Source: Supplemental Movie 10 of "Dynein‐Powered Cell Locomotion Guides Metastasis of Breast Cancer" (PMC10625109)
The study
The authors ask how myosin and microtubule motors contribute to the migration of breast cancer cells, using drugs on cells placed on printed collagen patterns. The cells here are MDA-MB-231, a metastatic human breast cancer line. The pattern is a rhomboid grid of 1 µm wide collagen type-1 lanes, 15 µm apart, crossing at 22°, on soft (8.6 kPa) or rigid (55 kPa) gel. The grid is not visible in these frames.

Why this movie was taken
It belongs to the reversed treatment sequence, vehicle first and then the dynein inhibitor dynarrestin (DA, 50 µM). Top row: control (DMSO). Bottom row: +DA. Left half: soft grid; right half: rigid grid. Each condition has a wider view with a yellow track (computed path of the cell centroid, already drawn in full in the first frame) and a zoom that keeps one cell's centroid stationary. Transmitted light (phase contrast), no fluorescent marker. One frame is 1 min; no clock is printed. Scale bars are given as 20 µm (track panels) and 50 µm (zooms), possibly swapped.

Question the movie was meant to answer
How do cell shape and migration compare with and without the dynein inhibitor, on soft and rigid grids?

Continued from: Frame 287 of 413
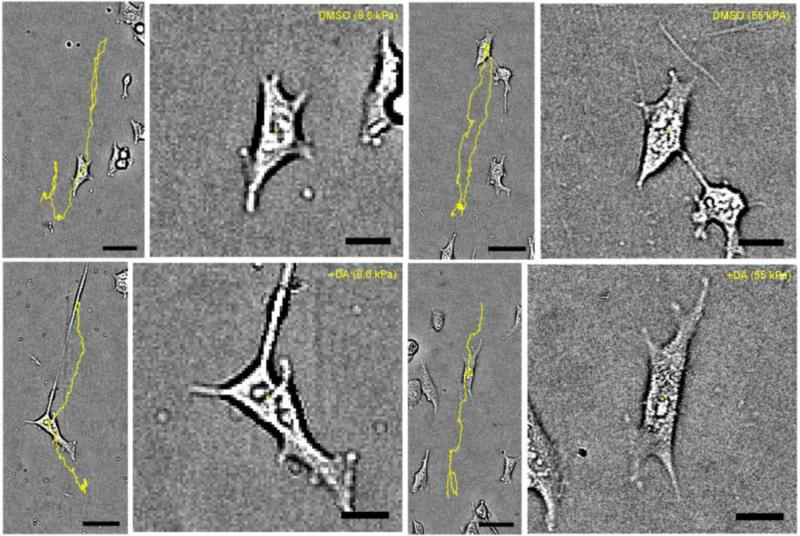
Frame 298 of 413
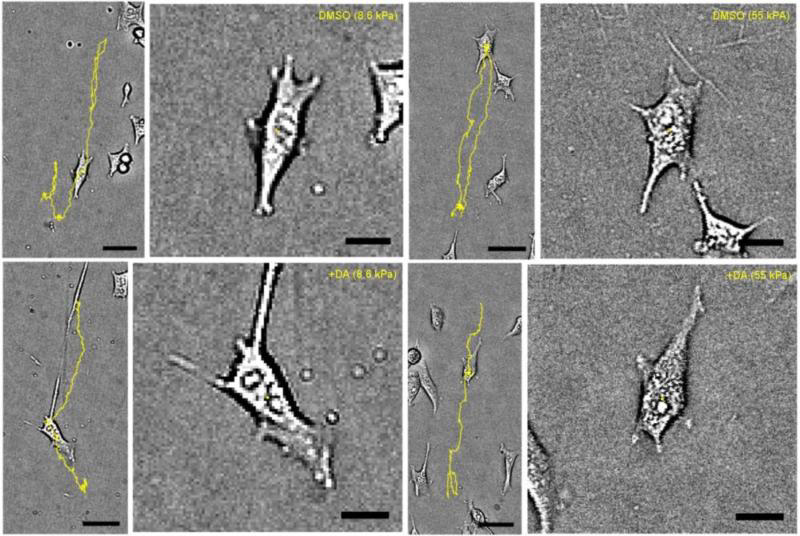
The contact on rigid gel ends by rupture. The control's bridge to its neighbour holds until frame 293 and has parted at frame 294. The neighbour, now star-shaped and freed from its sister, sends a prong back that nearly meets the control by frame 298. That weakens lasting repulsion as the explanation for its retreat. The control grows a long lower prong and keeps several corners, so it has no single axis.

The rigid dynarrestin cell delivers the contraction I expected. Its lower tail withdraws, abruptly between frames 293 and 294, while its long upper process stays out. It then flattens with short rear prongs, having advanced slightly.

The soft dynarrestin cell speeds up as its grips weaken. Its tether is now barely traceable along the middle, and its side arm slides back, uncovering the fibre that was on the gel before the cell arrived. Its body elongates toward the lower arm and moves about 15 µm in 11 minutes, the fastest of the four. Losing hold on one side therefore shifts the balance of pulling. The soft control drops a flank prong by frame 289 and becomes a spindle, with small flank knobs but little travel.

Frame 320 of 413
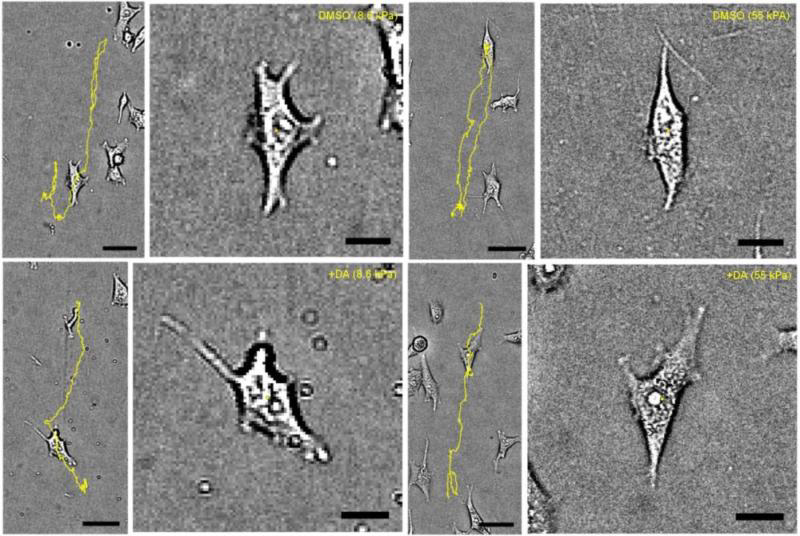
The dynarrestin cell on soft gel is cut in two by its own opposed pulling. A clear gap separates the tether's two halves by about frame 302, both still stretched. The stump on the body recoils between frames 313 and 316. The outer part, tens of micrometres long, loses its far hold between frames 316 and 317 and shortens into a compact, forked piece. Because it can be followed back as the arm's outer end, it is a severed part of this cell, probably without the nucleus, and not a neighbour. The body meanwhile moves about 17 µm toward its lower end. Its side process stretches along the old fibre on the gel and bends it, so it is pulling on it.

The rigid dynarrestin cell pulls in its rear by about frame 307, regrows a tail by frame 313, and moves about 23 µm toward its held front. The rigid control is touched again by the neighbour's prong at about frames 299-303, and they separate by frame 304 as the neighbour moves off. It then drops its corners and lower prongs after frame 313, becoming a spindle that barely travels. The soft control re-forks and broadens a side prong, slowed between competing grips.

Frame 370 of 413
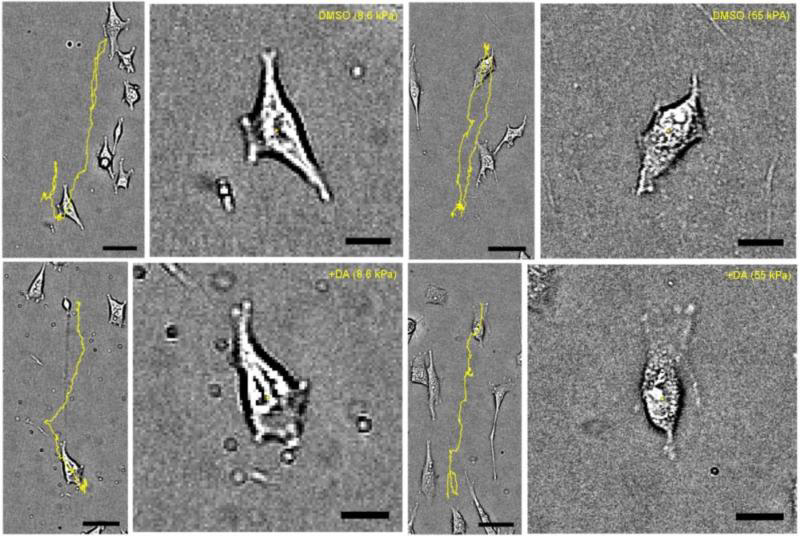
The dynarrestin cell on soft gel frees itself from the fibre it has been pulling. Its side process still follows the bent fibre at frame 352, and by frame 353 the cell has let go and shortened on that side. The fibre's outer part stays where it lay before the cell came; an oblique piece beside it was either bent or left by the cell. The body then draws its broad, many-pronged lower sheet and two upper prongs into one long axis by frame 370. It moves about 40 µm over the interval, as far as the soft control. The severed piece of its tether contracts into a smooth round body by about frame 337, smaller than the neighbour rounded for mitosis, and drifts upward along the old path.

The rigid dynarrestin cell spreads a forked front by frame 353 and stretches its tail. It narrows by frame 362, then draws in the tail and rounds, having advanced nearly 40 µm toward faint prongs still ahead. Contraction against a held front still works under the drug.

The soft control resumes its advance, stretching, releasing and re-extending its rear. The rigid control broadens, then shortens and starts back from its upper end from about frame 345, so controls reverse on rigid gel too.

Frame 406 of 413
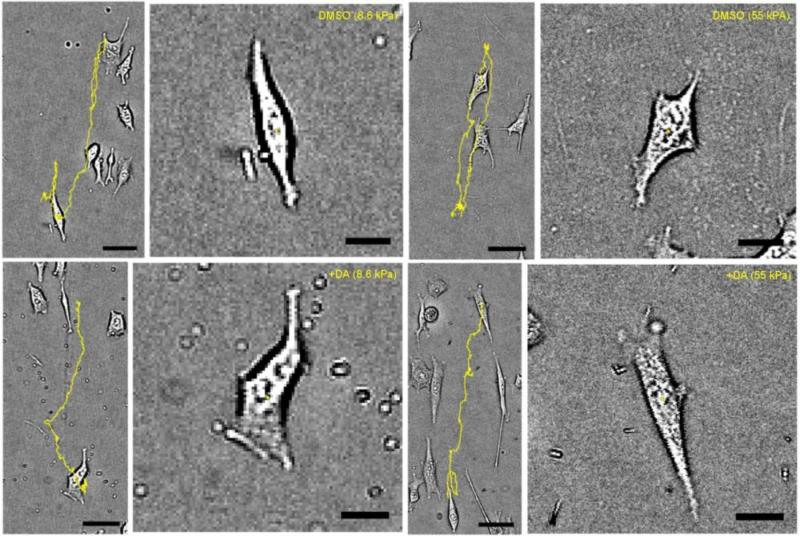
Both soft-gel cells reorient by swapping one grip for its neighbour, so competition between protrusions, probably on different lanes, goes on with or without the inhibitor. The soft control forks its long lower leg, then withdraws it between frames 388 and 394. A short neighbouring prong takes over, and by frame 406 the cell is a slim spindle shifted slightly to that side. The soft dynarrestin cell spans two upper prongs with a taut, concave edge. From about frame 388 one shrinks to a corner while the other lengthens into a thin arm, as a thin sheet spreads at the lower end. Both bodies move about 18 µm. The severed piece of its tether re-spreads from about frame 372 into a thin spindle, so it still adheres and extends without any visible nucleus.

The rigid dynarrestin cell again re-spreads toward its held front after rounding, with two lower prongs by frame 382. It keeps one, and moves about 34 µm upward, the most of the four, while that prong is drawn into a long tail, probably loading another contraction. The rigid control continues its reversal, moving about 24 µm behind its lower process while upper corners come and go.

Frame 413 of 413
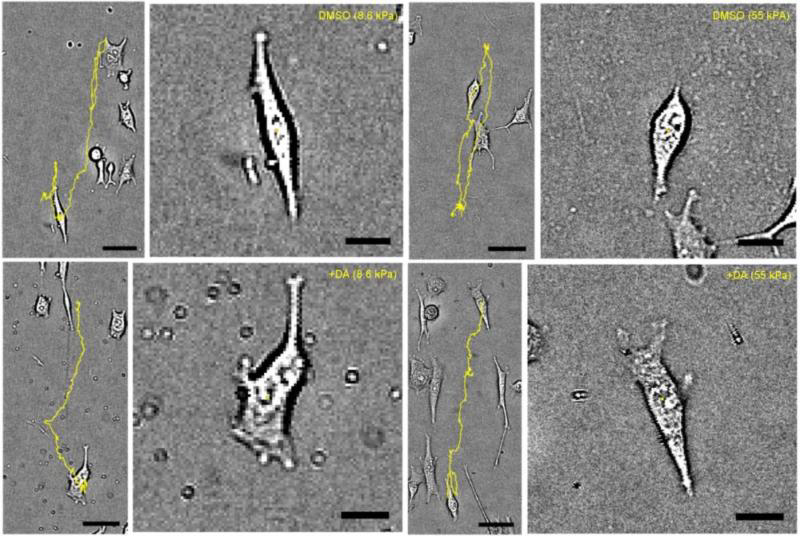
The rigid control contracts against a held front, the same way of moving I described in the rigid dynarrestin cell. Its upper prongs and side corners draw in mostly over frames 406-409, leaving a lens-shaped body. The lower process stays out and the cell moves that way, bringing its tip close to a neighbour's prong, without clear contact. The rigid dynarrestin cell keeps a concave, two-pronged front and partly draws in its tail after frame 411, so its rear release is slower this time.

The soft dynarrestin cell withdraws its lower side prong, re-forms short prongs along that edge and a new side corner, and keeps its upper arm. The soft control stays a spindle and lengthens slightly.

Both dynarrestin cells end about 250-290 µm from where they began, against about 160 µm for each control, because the controls turned back. Path lengths overlap, at roughly 300 and 400 µm in each pair. Dynein inhibition stops neither protrusion, contraction nor travel here; four cells cannot settle differences in speed or persistence.

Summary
MDA-MB-231 cells travel here by cycles of protrusion, adhesion, contraction and release. In all four, prongs compete, probably on different collagen lanes. Tension builds between held ends, and the cell moves when one end lets go.

The soft control turned round near frame 92, then travelled about 260 µm the other way, slowing around frames 275-310. The rigid control advanced until about frame 300 and reversed from about 345. It bridged a neighbour until frame 294 and was touched again near 299-303. That neighbour stayed linked to its sister for over three hours after division, until frame 287.

The soft dynarrestin cell moved steadily while drawing out a long arm, over 200 µm by frame 258, whose far tip crawled the opposite way. The arm thinned, parted by about frame 302, and left a severed piece that rounded up and re-spread. The cell also pulled on a fibre already lying on the gel. The rigid dynarrestin cell first made a round trip of about 30 µm, then repeatedly contracted toward prongs that stayed out (near frames 183, 218, 240 and 370).

Dynein, microtubules and myosin were not visible, so their roles are inferred.

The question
The movie answers partly. On soft gel the control was mostly a compact-outlined spindle, while the dynarrestin cell had several arms (frames 124, 229, 287). On rigid gel both cells alternated between stretched and compact, so shape differed less.

Dynarrestin did not stop migration on either gel. Mean speeds were about 0.96 (control) and 0.73 µm/min (treated) on soft gel, and 0.75 and 0.97 on rigid gel, so there is no consistent change. Treated cells ended 250-290 µm from their starts and controls about 160 µm, because each control doubled back. Distances take the track bar as 50 µm. In fibrosarcoma cells, dynein depletion likewise spared flat-surface migration but impaired it in 3D collagen (PMC5893312). Dynarrestin also alters PTPIP51 interactions (PMC6510450), so it may not act through dynein alone. The control tracks continue beyond frame 413, so whole drawn paths should not be compared. One cell per condition cannot establish effects of drug or stiffness.

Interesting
1. Both controls made long reversals, whereas the treated cells made only a short one (rigid, frames 30-65). Dynein might help reposition the centrosome when polarity flips. Confidence is low: chance or lane layout could explain it. Count reversals in many cells with labelled centrosomes, with and without dynein knockdown.

2. Cells contract toward a held front (rigid dynarrestin cell, frames 218 and 240; rigid control, 406-413). Stable front adhesions may turn contraction into travel. The movement is clear, the mechanism only probable. Combine traction force microscopy with a labelled adhesion protein, then inhibit myosin II.

3. The soft dynarrestin cell pulled itself in two (frames 167-317), and the lost piece re-spread by frame 395. Impaired dynein might let two fronts coexist, but one event cannot show this. Cells without nuclei are known to polarise and migrate (PMC7500557). Label nuclei and microtubules, and count severed arms in many control and treated cells.

